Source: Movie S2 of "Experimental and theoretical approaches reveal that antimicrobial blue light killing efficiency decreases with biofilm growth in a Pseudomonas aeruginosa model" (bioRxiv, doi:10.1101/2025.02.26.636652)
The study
The authors grow P. aeruginosa PAO1 biofilms under flow in small PDMS-glass channels on a microscope stage, irradiate chosen positions with 405 nm light at different biofilm ages, and compare cell killing with a physical model.

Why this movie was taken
It is a control without irradiation, the same kind of recording as Movie S1 at a different position. Single panel, transmitted-light (brightfield, no phase) time-lapse in grey; no fluorescent marker is shown. Focus is on the internal top surface of the channel (1 mm x 0.25 mm x 30 mm), 40x objective. Cells were injected, left 30 min at 37°C, then supplied with M9CA medium; the methods give 0.5 mL/h. One frame every 10 min; 144 frames, so about 24 h. No clock or scale bar is visible in the frames supplied; the methods give a camera field of about 215 x 165 µm. The diagonal lines and the bright spot in the first frame are not explained.

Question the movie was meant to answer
What happens over time to the bacteria at this channel surface under flow, without blue light?

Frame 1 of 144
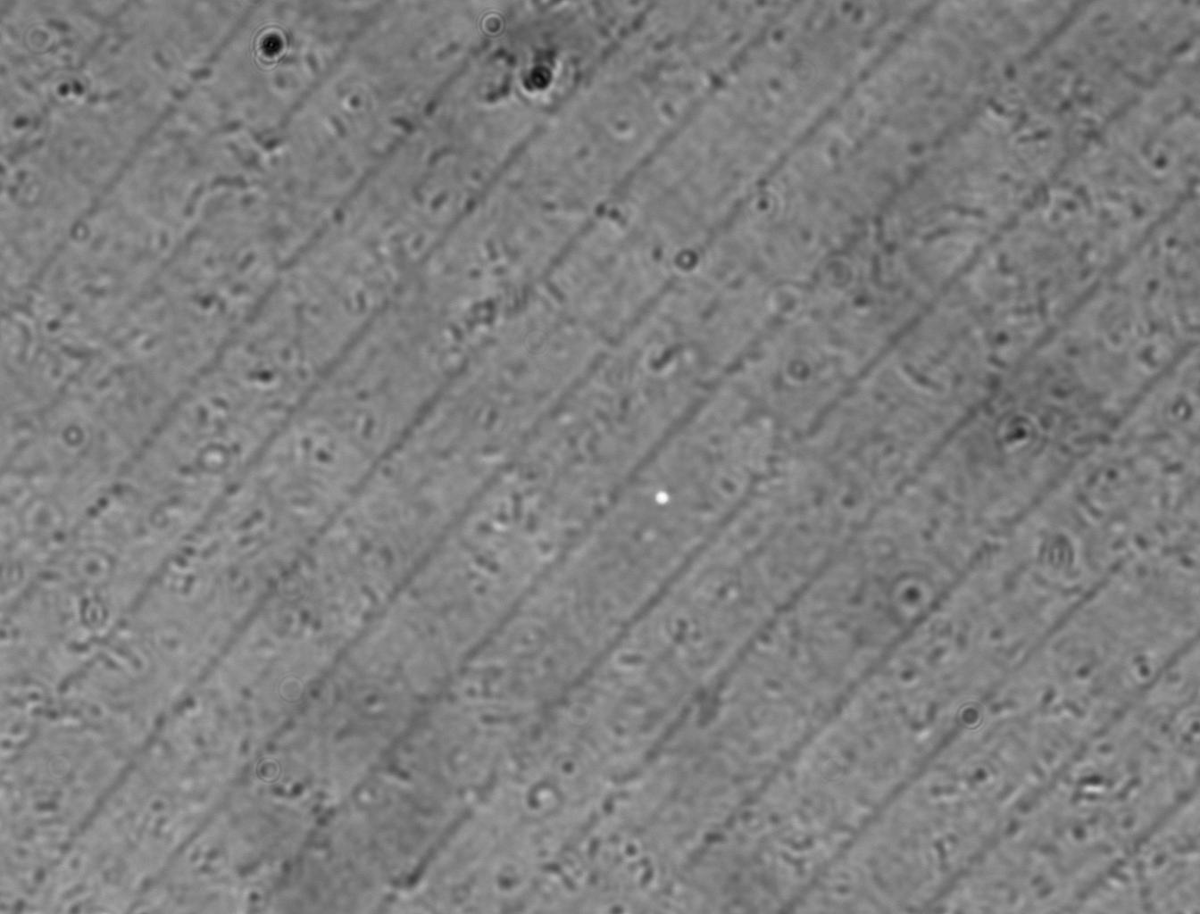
Pseudomonas aeruginosa PAO1 is at the start of surface colonisation here: the ceiling of the flow channel carries a sparse scatter of single rods, pairs and small loose groups, with bare surface between them. Without phase contrast, the cells show only because they refract light, as short dark or bright-edged marks about 2-3 µm long at the stated field size. The bright spot, the large dark body nearest the upper left corner and the broad shaded areas recur at the same places in the companion recording of another position, so they belong to the optics. Other round, ringed objects may be cells attached end-on, cells out of focus or debris, and one frame cannot tell attached cells from drifting ones.

In other work, this rod first attaches reversibly using its polar flagellum and type IV pili. Rising c-di-GMP then favours stable attachment and secretion of Psl, Pel and extracellular DNA, the matrix that holds daughter cells together. Flow brings nutrients and oxygen, removes waste and planktonic cells, and applies shear; 0.5 mL/h through this cross-section averages roughly 0.6 mm/s. Biofilm gain therefore depends on division and attachment outpacing detachment.

With no blue light, the movie tests what this balance produces over about 24 h, the baseline for judging killing. I see no dense microcolony or continuous layer yet. The parallel diagonal lines probably belong to the channel material, and a few rods lie along them, though preferential attachment there is unproven.

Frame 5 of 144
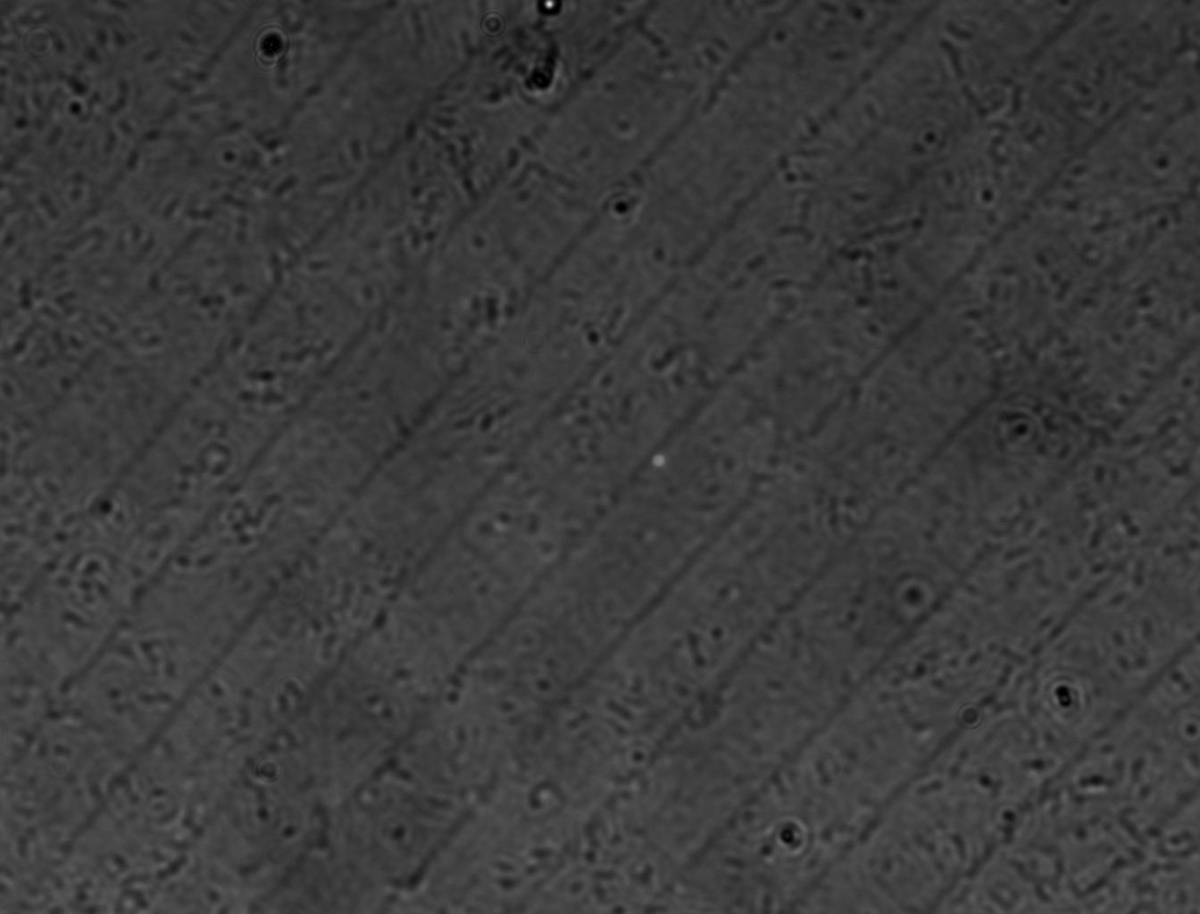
The PAO1 population is turning over on the channel ceiling and becoming denser over about 40 minutes, still without a continuous layer. Most rods and loose groups are rearranged between frames, so much of the population is probably moving over the surface or exchanging with the flow. Twitching by type IV pili could move cells this far, but at 10-minute sampling I cannot follow individuals or separate crawling from detachment and new arrival. In another PAO1 flow study, many cells stayed only 5-10 minutes before leaving, while the rest stayed through a division of about 27 minutes [PMC10259483]; if growth is similar here, about one division could fit.

A bright-edged rod-like mark and a small curved mark near the middle keep their places. They also keep their length and outline, so they need not be growing cells: non-dividing cells, debris or surface features would look the same.

More rods lie toward both sides of the field than in the middle (flow direction is unknown). Several large ringed bodies settle in after the first frame and then hardly move, so they are probably particles or clumps resting on the surface. The abrupt darkening also affects bare surface, so it reflects illumination or exposure, not biomass.

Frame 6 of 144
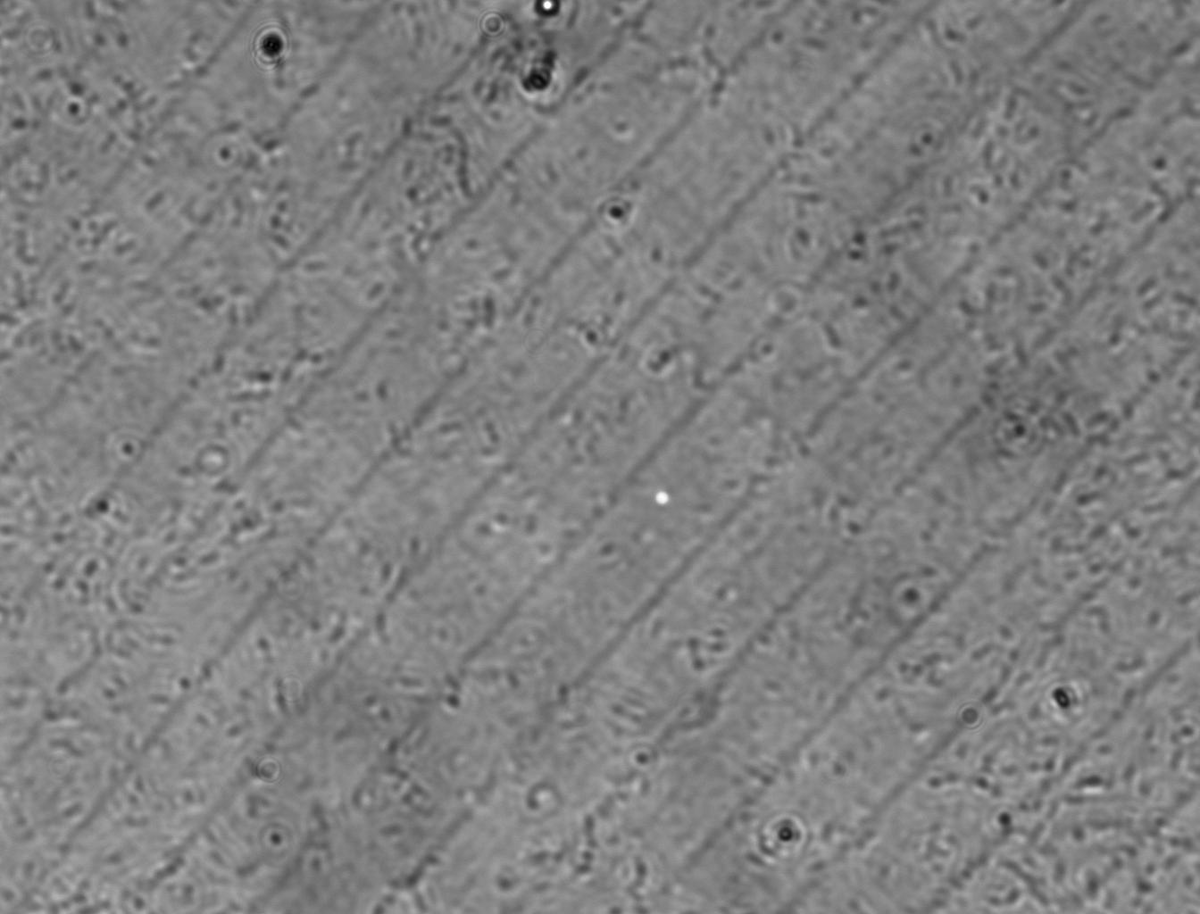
The PAO1 population is still reshuffling on the channel ceiling; dimming of the previous frame hides any gain within these 10 minutes, but against the last bright frame before it cover is creeping up. A row of rods toward the upper right is gone and another row has broken up, while a short chain now lies near the lower edge.

Such quick loss of rows suggests that those cells were not yet locked together by matrix. Pilus-driven crawling, or release and reattachment under flow, could each explain it, and one frame per 10 minutes cannot separate them. The interval is also too short for a full generation, so division probably contributes little to the rearrangement.

The bright-edged mark left of centre and the close group beside one of the diagonal lines stay put, and so does the curved mark near the middle, which gains a dark spot, perhaps a cell lodged against it. None has lengthened since the start, so their staying says little about how firmly growing cells are held.

Brightness has recovered across cells and bare surface alike, which supports the earlier reading of the darkening as an illumination change.

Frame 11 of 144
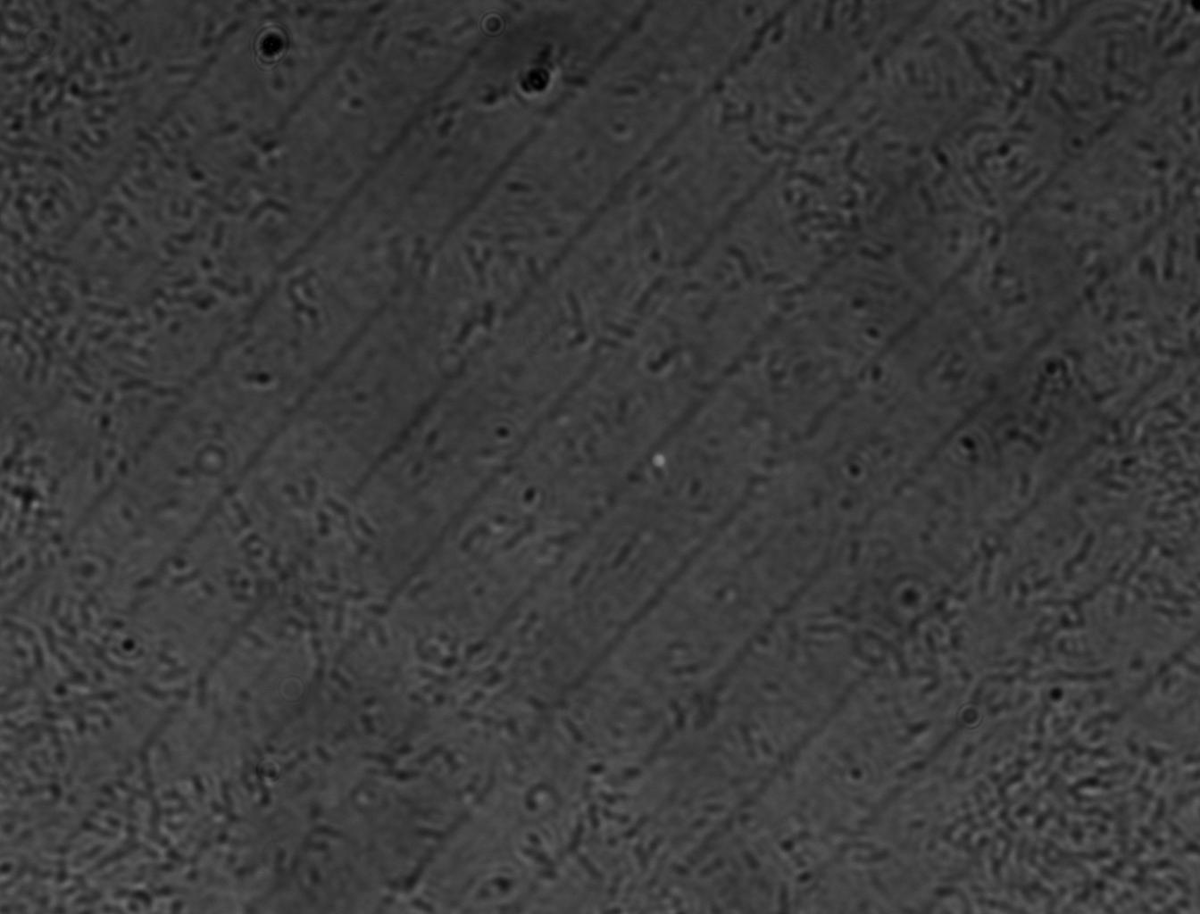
PAO1 loses part of its cover in the middle of the field and then regrows, so these 50 minutes are not a steady gain. Between frames 7 and 8 many loose rods vanish from the middle and the upper left of centre, leaving clean surface; the large ringed bodies go in the same interval. Roughly a third of the marks that look like mobile cells are gone, while rods at the left and right edges largely stay. A brief flow disturbance or a passing bubble would strip weakly held cells this way, though the cause is not visible. The substrate lines stay equally sharp, so defocus does not explain it.

Cover returns to its earlier level by about frame 10, but redistributed. Crowded patches now fill the left side and the lower right corner, with rods close together and many side by side, while the central strip stays sparse. The jump between frames 8 and 9 is too large for division alone, so cells probably also crawled in or attached from the flow; later gains are slow enough for division to supply most of them. Crowding fits daughters staying near their mothers, perhaps helped by pili or early Psl, neither visible here.

The bright-edged mark, the curved mark and the group on a diagonal line survive the loss, so these at least are firmly fixed, whether or not they are growing cells.

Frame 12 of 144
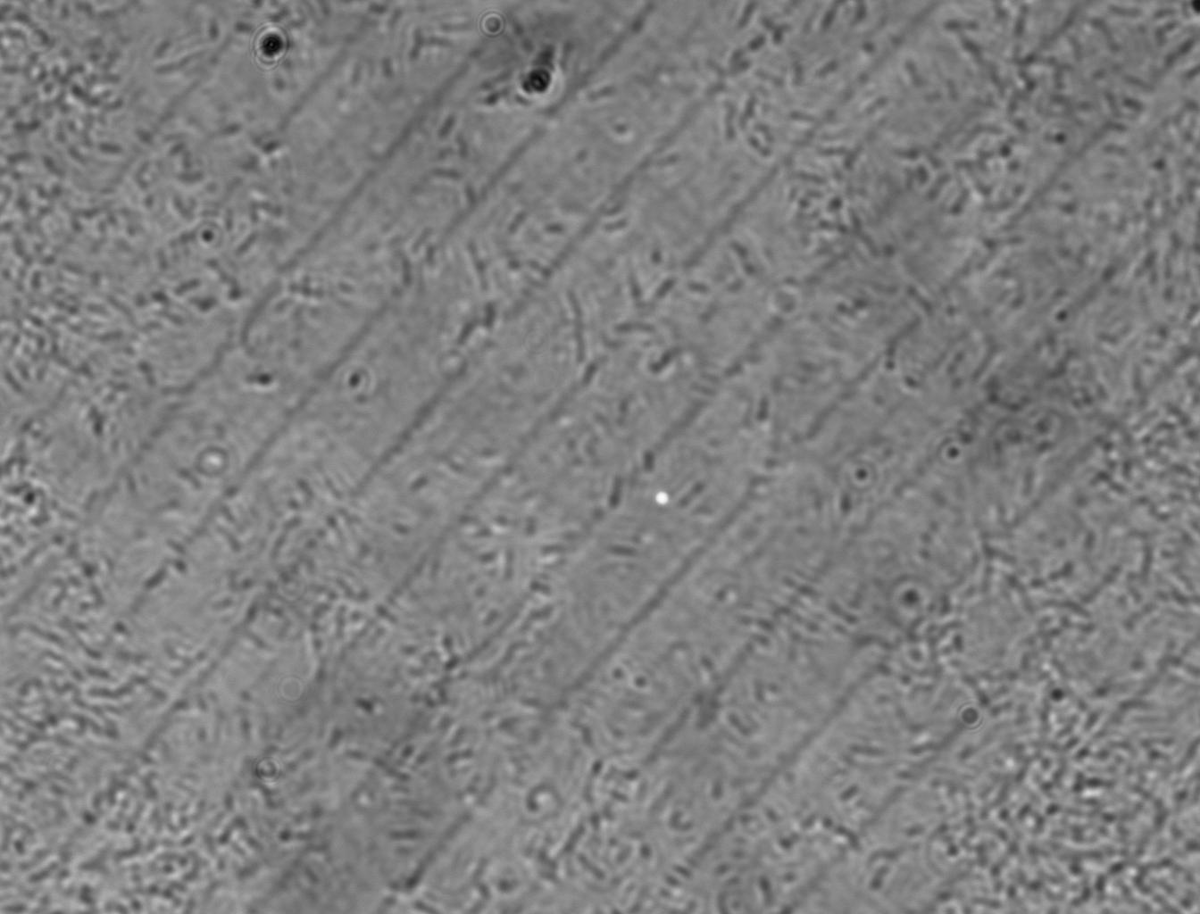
The PAO1 patches hold their ground and keep adding cells while individuals change places. The dimmed previous frame cannot be compared directly, but against frame 10 the cover has clearly grown over 20 minutes, and the middle is about back to the cover it had before the loss at frame 8. In the left and lower right patches, rods lie close together, and several on the left run roughly parallel. Side-by-side packing is expected when rods divide or crawl within a crowd, but I cannot tell which acts here. The sparser centre still reshuffles, so matrix is probably not yet locking most cells together. The bright-edged mark, the curved mark and the group on a diagonal line again stay put without lengthening, so they are probably not growing cells.

Small dark round bodies also come and go: two near the centre and one at the left are gone, and others appear elsewhere. They may be cells standing on one pole, a posture known in surface-exploring P. aeruginosa, or drifting cells or particles.

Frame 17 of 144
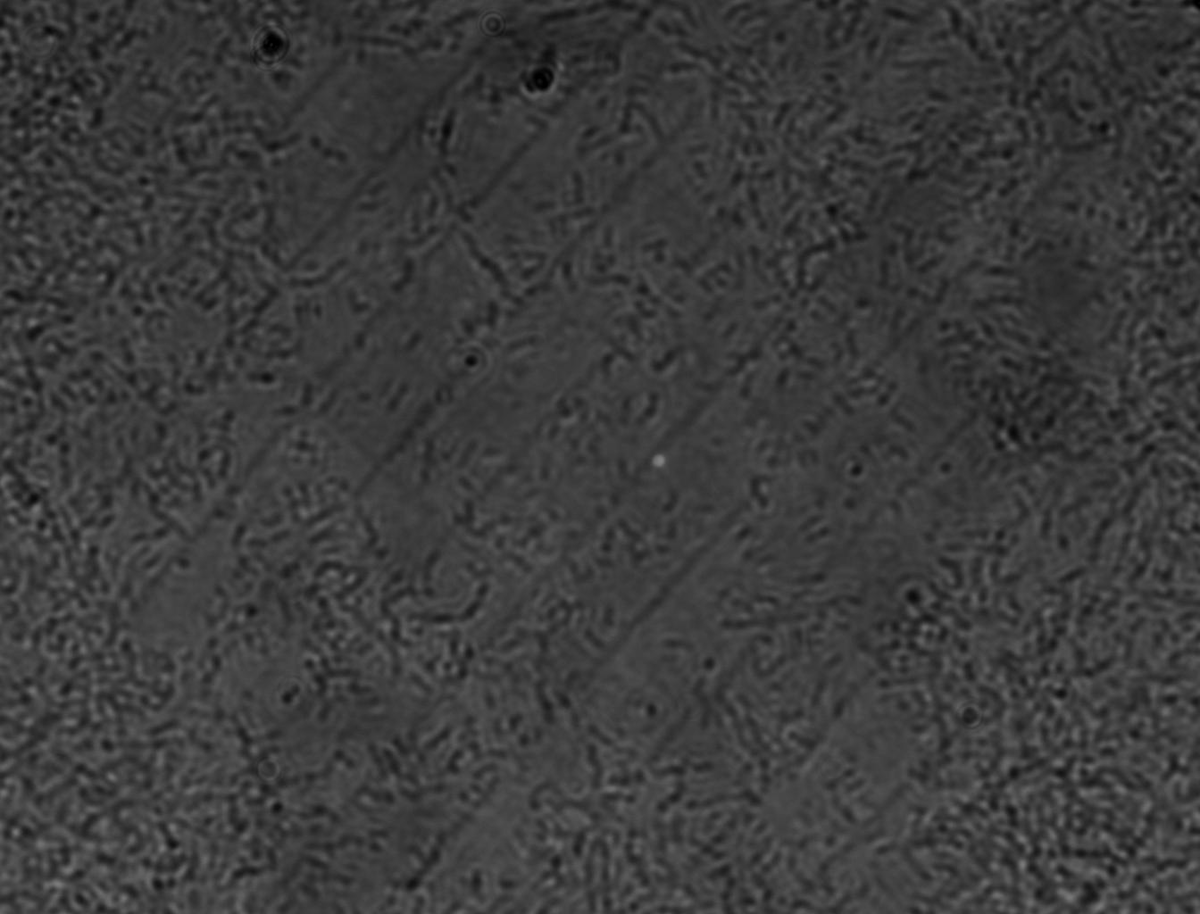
PAO1 is spreading inward from its crowded patches. Over these 50 minutes the left and right populations thicken, and rods increasingly join into winding end-to-end rows that reach into the sparser centre, which still has bare surface. Cover rises over several frames before the final dimming, so the gain is real rather than an illumination effect.

The cover of cell-like marks grows by about 60% between frames 12 and 16, a doubling in about an hour. Division at a normal pace could supply all of this, so crawling and attachment from the flow may mainly redistribute cells or replace those lost. One row in the lower right half keeps roughly the same course from frame 15 onward while its rods rearrange. It may be a preferred route: in other work, twitching cells leave Psl trails that favour later colonisation [PMC10259483], but no trail is visible here.

Short dark marks also cluster at the right, perhaps tightly packed or tilted cells, although part of that area is shaded by the optics. The bright-edged mark and the curved mark still hold their sites with unchanged outlines as cells crowd around them, which again fits non-growing cells, debris or surface features.

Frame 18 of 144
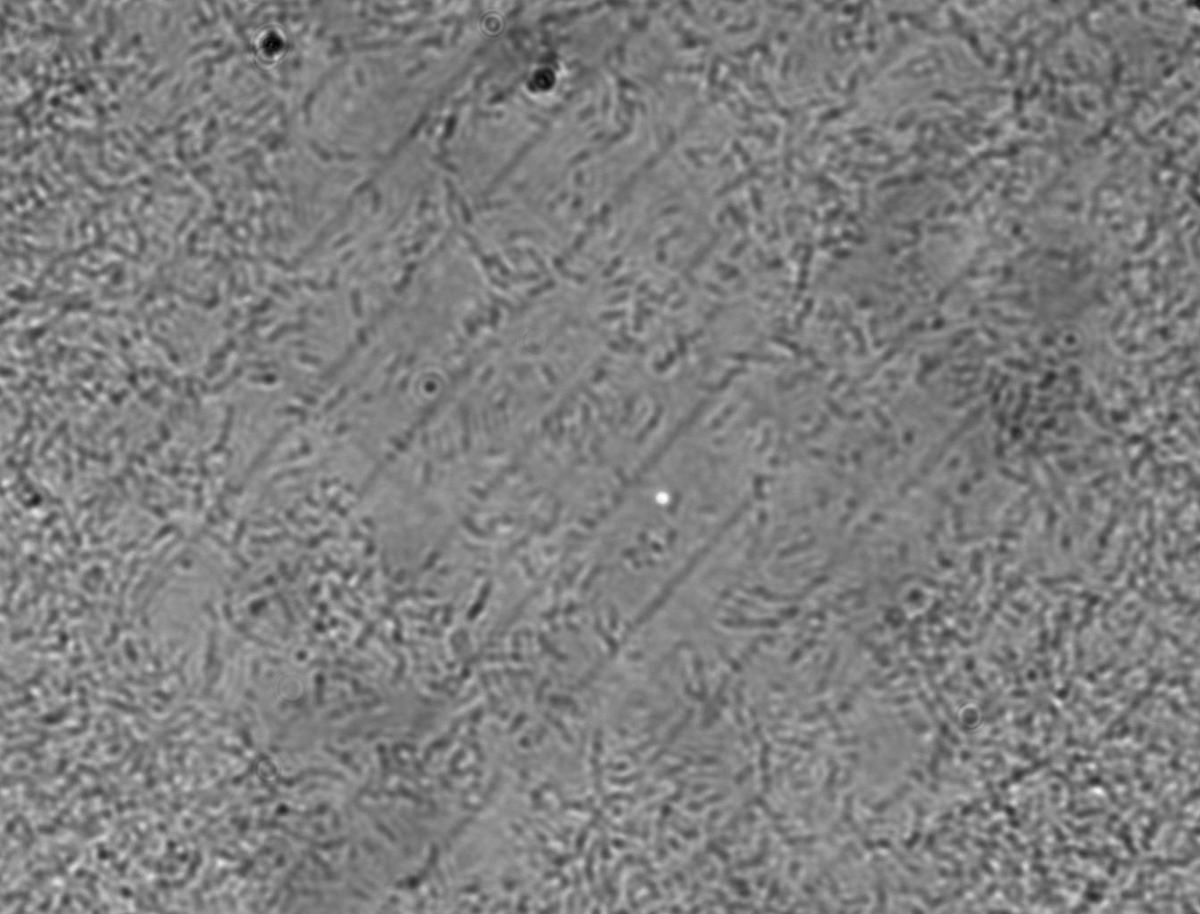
PAO1 keeps consolidating its crowded flanks while loosely placed rods still change partners, so cells are accumulating without yet being fixed in place. Left of the lower centre, rods pack more tightly into a compact patch, and the gaps around it shrink. The recovered illumination exaggerates this, but the change in cell arrangement is real. Ten minutes is too short for a full generation, so cells crawling or attaching from the flow probably contributed alongside the divisions that fell within this interval.

Beside that patch, a curved end-to-end row has broken up, leaving an isolated rod near its former end. Such a row was evidently not bound by rigid matrix, although weak Psl contacts remain possible. The winding row in the upper centre broadly keeps its course, whereas the lower right row now includes several rods stacked side by side. The idea of preferred routes therefore gets mixed support. A few short dark marks have also appeared together in the sparse centre, perhaps new arrivals or tilted cells.

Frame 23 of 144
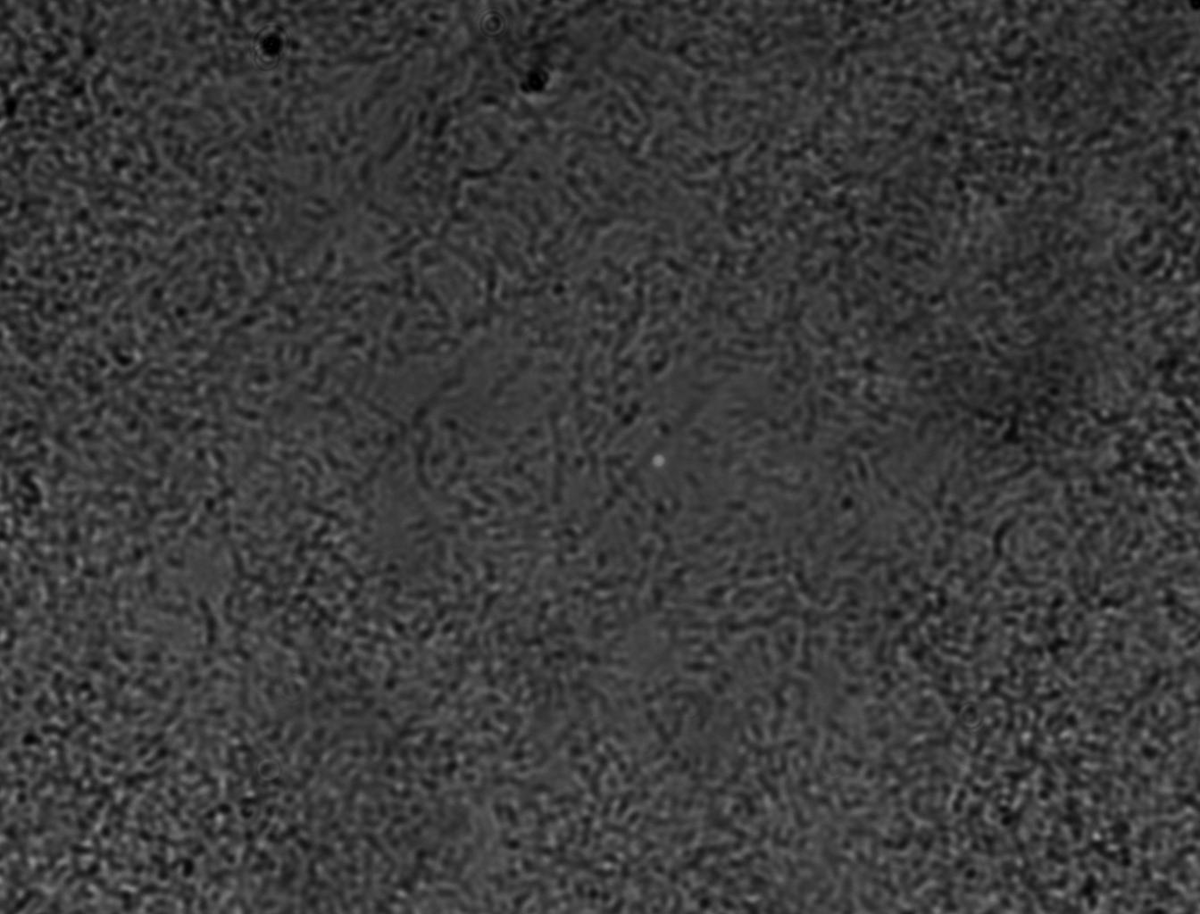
PAO1 is closing the last large open strip, moving from crowded flanks toward a nearly continuous but still loose layer. Over these 50 minutes rods fill the centre step by step, and the bare pocket below the left patch is largely taken over, while a smaller one to its left shrinks but persists. This gain is already clear before the final dimming, which exaggerates the disappearance of the diagonal lines.

Infilling from several sides at once fits roughly one round of division plus cells crawling or attaching from the flow; counts would be needed to separate them. Rods in the flanks are now hard to resolve, perhaps because they overlap or tilt as a second layer begins, though defocus could look the same.

The row in the lower right half lengthens into a nearly straight line by frames 21-22 at the same site, which strengthens the preferred-route idea. Neighbouring rods still rearrange, so the population as a whole is probably not yet locked by matrix.

